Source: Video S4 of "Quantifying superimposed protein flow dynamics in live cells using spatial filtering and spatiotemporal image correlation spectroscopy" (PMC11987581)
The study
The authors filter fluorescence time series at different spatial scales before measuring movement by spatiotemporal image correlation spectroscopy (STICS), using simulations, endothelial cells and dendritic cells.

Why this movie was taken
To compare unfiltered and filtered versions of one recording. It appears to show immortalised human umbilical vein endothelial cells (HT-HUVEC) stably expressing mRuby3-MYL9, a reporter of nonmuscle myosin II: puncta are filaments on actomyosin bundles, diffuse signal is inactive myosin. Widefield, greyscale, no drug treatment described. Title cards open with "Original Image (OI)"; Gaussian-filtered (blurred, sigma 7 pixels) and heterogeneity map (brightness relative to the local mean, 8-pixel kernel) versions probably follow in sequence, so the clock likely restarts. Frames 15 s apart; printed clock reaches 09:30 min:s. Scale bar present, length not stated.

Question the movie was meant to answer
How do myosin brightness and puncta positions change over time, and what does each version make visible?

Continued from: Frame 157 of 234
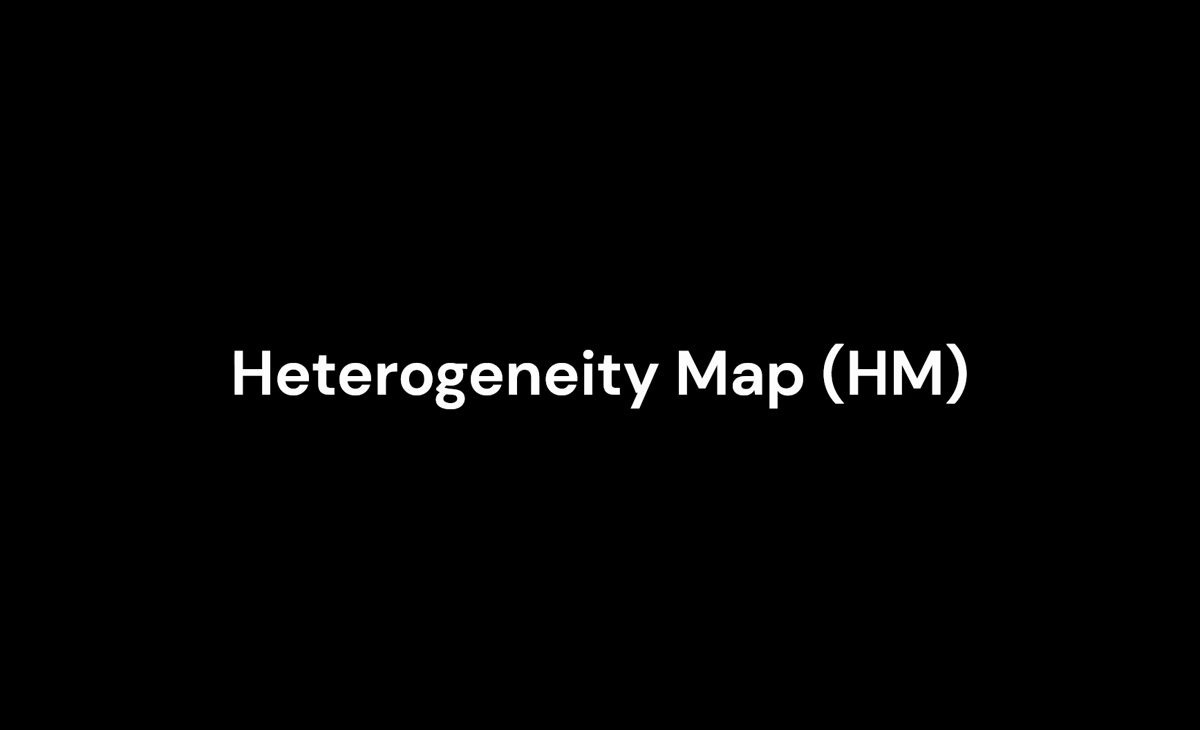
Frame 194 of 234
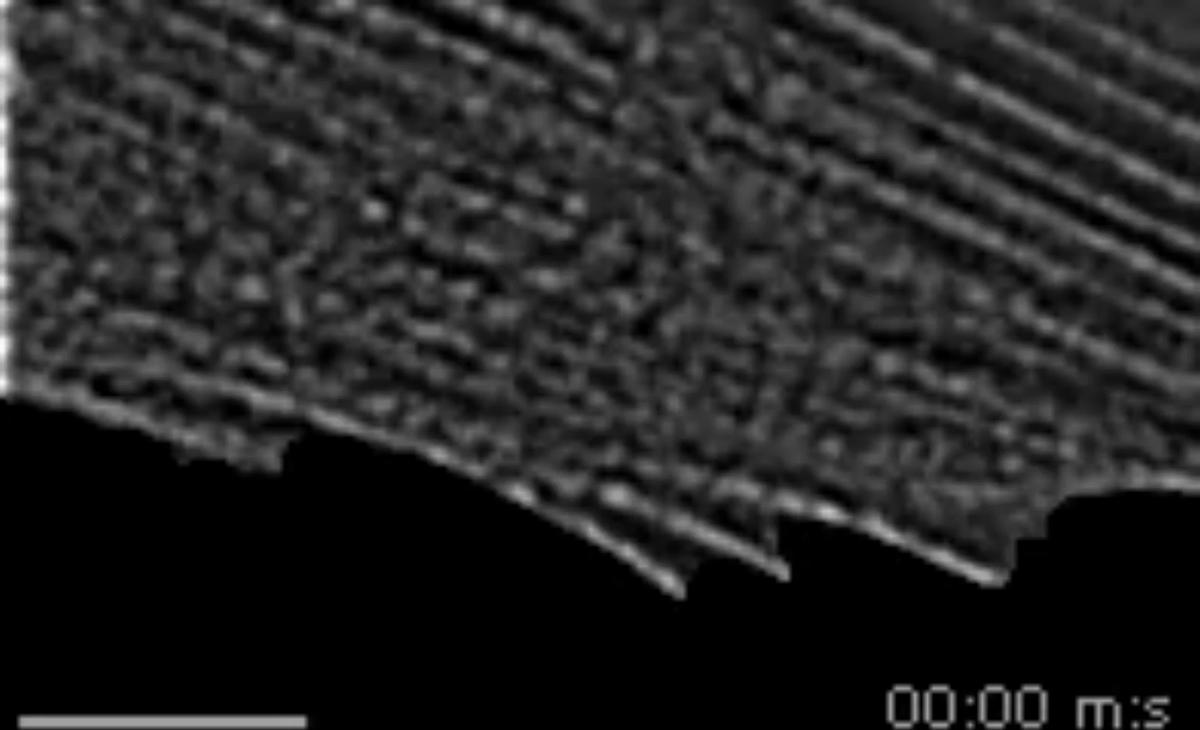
At the restarted 00:00, the same endothelial cell's contractile network is shown with regional MYL9 content largely divided out, and order spreads further than the raw signal suggested. The thick stress fibres stand out as parallel lines. Across the MYL9-poor middle, puncta are already present, some in short rows with the same slant. This fits sparse filaments sharing the main tension axis, so later filling there may add to an existing network, although the map also lifts weak texture.

Each spike is the tapered end of a myosin-bearing bundle that continues into the cell; the one nearest the far end joins the bundle lining the border. This supports bundle ends held at adhesions over passive fibres left behind. Faint webs between the bundles are probably thin cytoplasm, which could withdraw while the tips hold.

At the far end, the ragged fringe lies outside an inner edge bundle, as a small protrusion or ruffle would. The sharp outer border may be a mask, so thinner lamella could be hidden. No movement can be read yet.

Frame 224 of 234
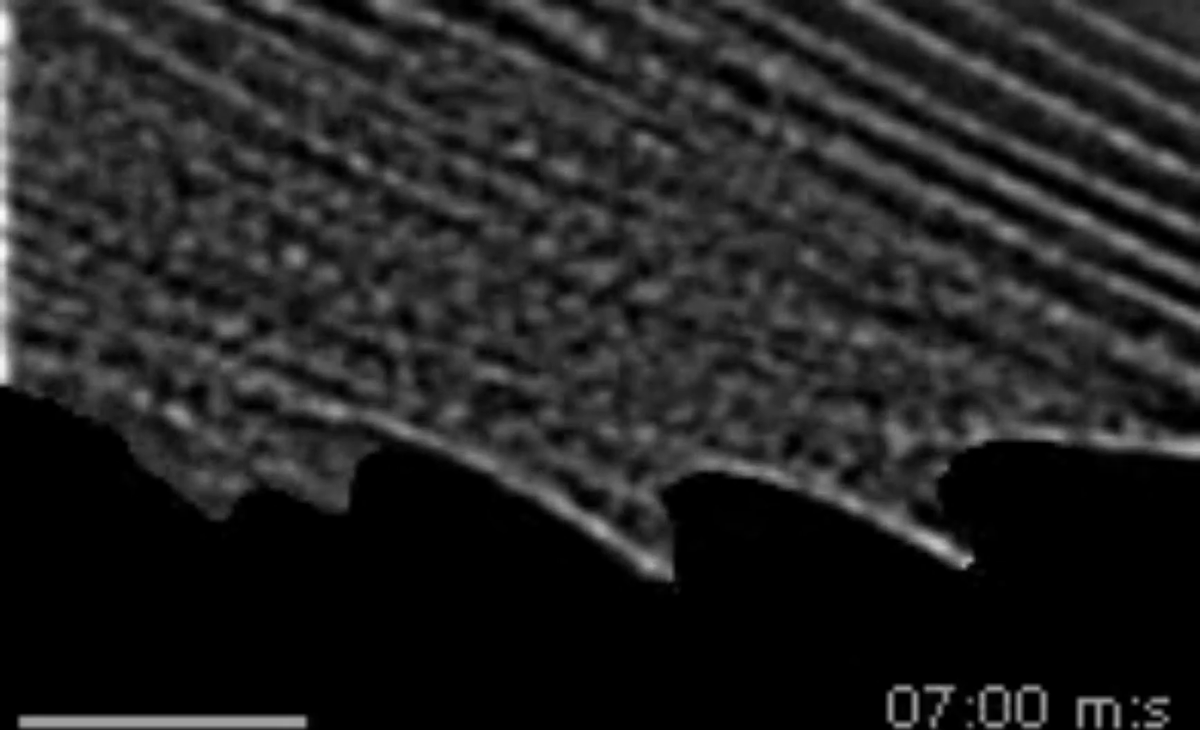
The cell carries its myosin puncta inward while it withdraws the thin webs between its anchored bundles. Across the middle and behind the spikes, puncta move away from the free edge as a coherent pattern, at about 2–4% of the scale bar per minute, and the pattern persists for at least 30 s. Transport of assembled filaments is therefore part of the change. At the far end this flow nearly stalls after about 04:00, with puncta briefly drifting toward the spikes, perhaps because the network contracts toward the passing pulse.

The middle spike shortens from about 00:45 and is at most a stub on its neighbour's base by 04:30; the web beside the stress-fibre-side spike hollows out mainly after 03:15. Smooth, MYL9-lined rims border the arcs, fitting contractile edge bundles under tension. That spike's tip draws back clearly from about 06:00.

At the far end, the edge bundle loses definition around 04:30 and a weakly textured protrusion pushes past it. It widens toward the spikes, is largest near 06:15 and is shrinking by 07:00. Since it expands after the regional signal peaks at the field's margin, a ruffle cannot explain that earlier rise.

The thick fibres persist. Behind the spikes, puncta rows give way to finer, less aligned mottling.

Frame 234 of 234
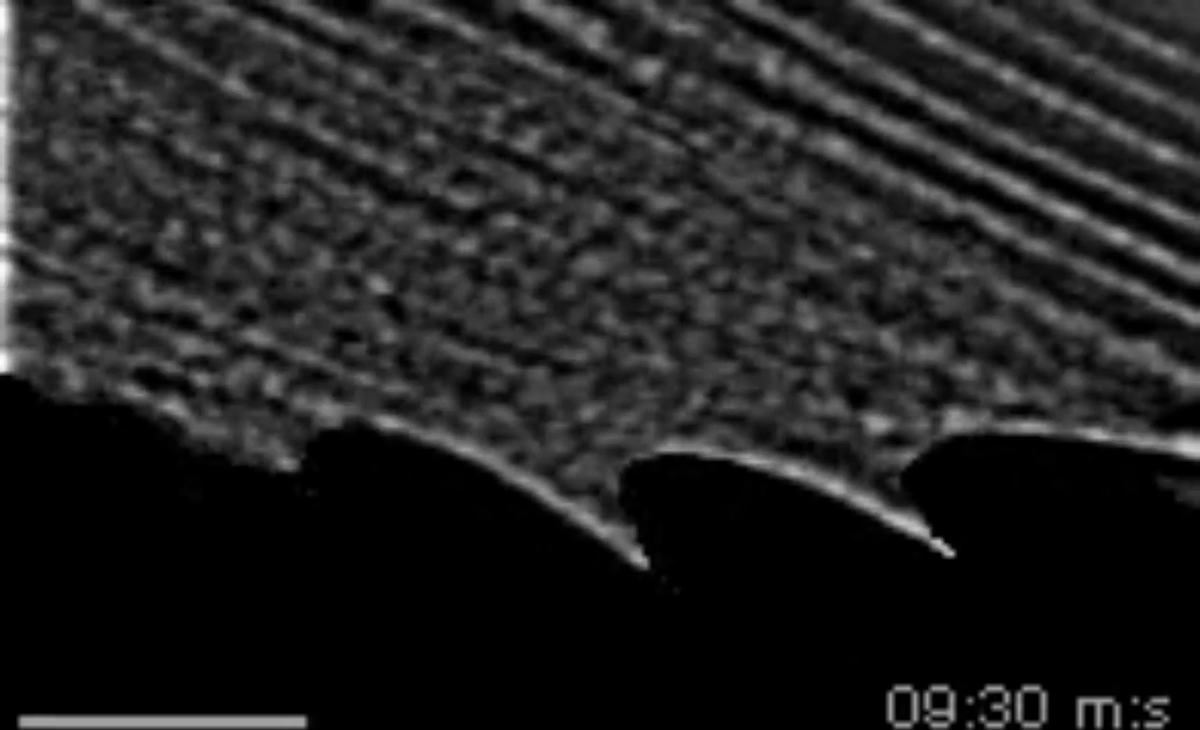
The cell takes back the protrusion at its far end, completing what looks like a ruffle's life cycle. The sheet has shrunk steadily to about half its greatest extent by 08:15, loses its outer lobe by 08:45 and has mostly collapsed by 09:30, as the remnant turns mottled. A row of puncta at its base persists and becomes the new border, so filaments there may have helped draw the sheet in, though lost actin protrusion could suffice.

Between the bundles, the webs hollow further and the arcs deepen beneath intact MYL9 rims. The stress-fibre-side spike draws back further. Its neighbour's bright end recedes slightly while the faint tip stays almost in place, so only one anchor clearly yields.

Puncta keep flowing inward, and behind the spikes they move faster than in the first half, at about 3.5% of the scale bar per minute. Stronger pull or weaker anchorage could cause that. These puncta remain dense but are less aligned than at the start and do not form lasting bundles. Their contrast with the surroundings holds as regional content rises, so added diffuse myosin alone is unlikely. Unaligned filaments or a thicker cortex explain the late rise better than new stress fibres. The thick fibres persist throughout.

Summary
An endothelial cell balances actomyosin pull against its anchorage. MYL9-bearing bundles probably shorten by myosin filaments sliding actin, while adhesions (unlabelled here) hold their ends. One 9.5-minute recording is shown three times, so the versions are not independent repeats. At 00:00 the cell has aligned thick stress fibres, a mottled, MYL9-poorer middle and a spiked free edge. Myosin puncta flow inward from that edge for most of the movie, at about 2–4% of the scale bar per minute, and MYL9-lined arcs deepen steadily between the spikes. The middle spike shortens from about 00:45 and is at most a stub by about 05:00. The spike on the stress-fibre side draws back from about 06:00, suggesting a yielding anchor. A regional MYL9 pulse rises at the far end from about 01:30, is strongest at the field's margin near 04:00, and its crest moves toward the spikes, weakening across the middle. MYL9 behind the spikes rises gradually from about 04:00 to the end. A ruffle-like protrusion at the far end is largest near 06:15 and mostly collapsed by 09:30. The thick fibres persist and drift slightly inward, so remodelling is concentrated in the edge and the less ordered cortex.

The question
Largely answered. Brightness and position change differently. MYL9 brightness changes as a regional pulse that moves toward the spikes at about a third of a scale-bar length per minute, plus a build-up behind the spikes (blurred version, frames 116–156). Puncta move inward, mostly away from the spikes, about ten times more slowly (unfiltered, 39–79; heterogeneity map, 194–234), so the pulse is not filaments being carried along. The unfiltered version shows both at once. Blurring isolates regional content and reveals the travelling pulse. The map reveals bundles, webs and puncta flow, but hides absolute content and trims faint edges. Puncta motion was measured as a pattern, not filament by filament, so assembly and loss of single filaments remain unresolved. Speeds cannot be given in micrometres because the scale bar's length is not stated. Thickness cannot be separated from recruitment.

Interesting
1. The pulse crest and the puncta travel in mostly opposite directions. The far border withdraws as the pulse builds, mainly between 01:00 and 03:30, and the ruffle expands only after the peak. A wave of Rho-driven myosin recruitment, like the Rho activity waves seen in other cells (PMC7710677), could explain this, or thickening cytoplasm could mimic recruitment. I am fairly sure of the timing, unsure of cause. Image a volume marker, F-actin and a RhoA sensor, then inhibit ROCK locally.

2. Neighbouring anchors behave differently: one spike is absorbed, one draws back by about 15% of the scale bar and one holds, with only its bright end receding slightly. Inward flow behind the spikes quickens late, as the second spike retreats. Adhesions may differ in strength or load. I am confident about the differences, less so about adhesions; test with paxillin imaging, traction force microscopy and laser cutting of an arc.

3. MYL9 rises behind the spikes without lasting bundles forming, and puncta there brighten in proportion, whereas in the far-end pulse the signal rises with little change in punctate texture. The first fits unaligned filaments or a thicker cortex; the second fits soluble or unresolved myosin. Confidence is low. TIRF or super-resolution imaging, phospho-MYL9 staining and photobleaching recovery could distinguish them.

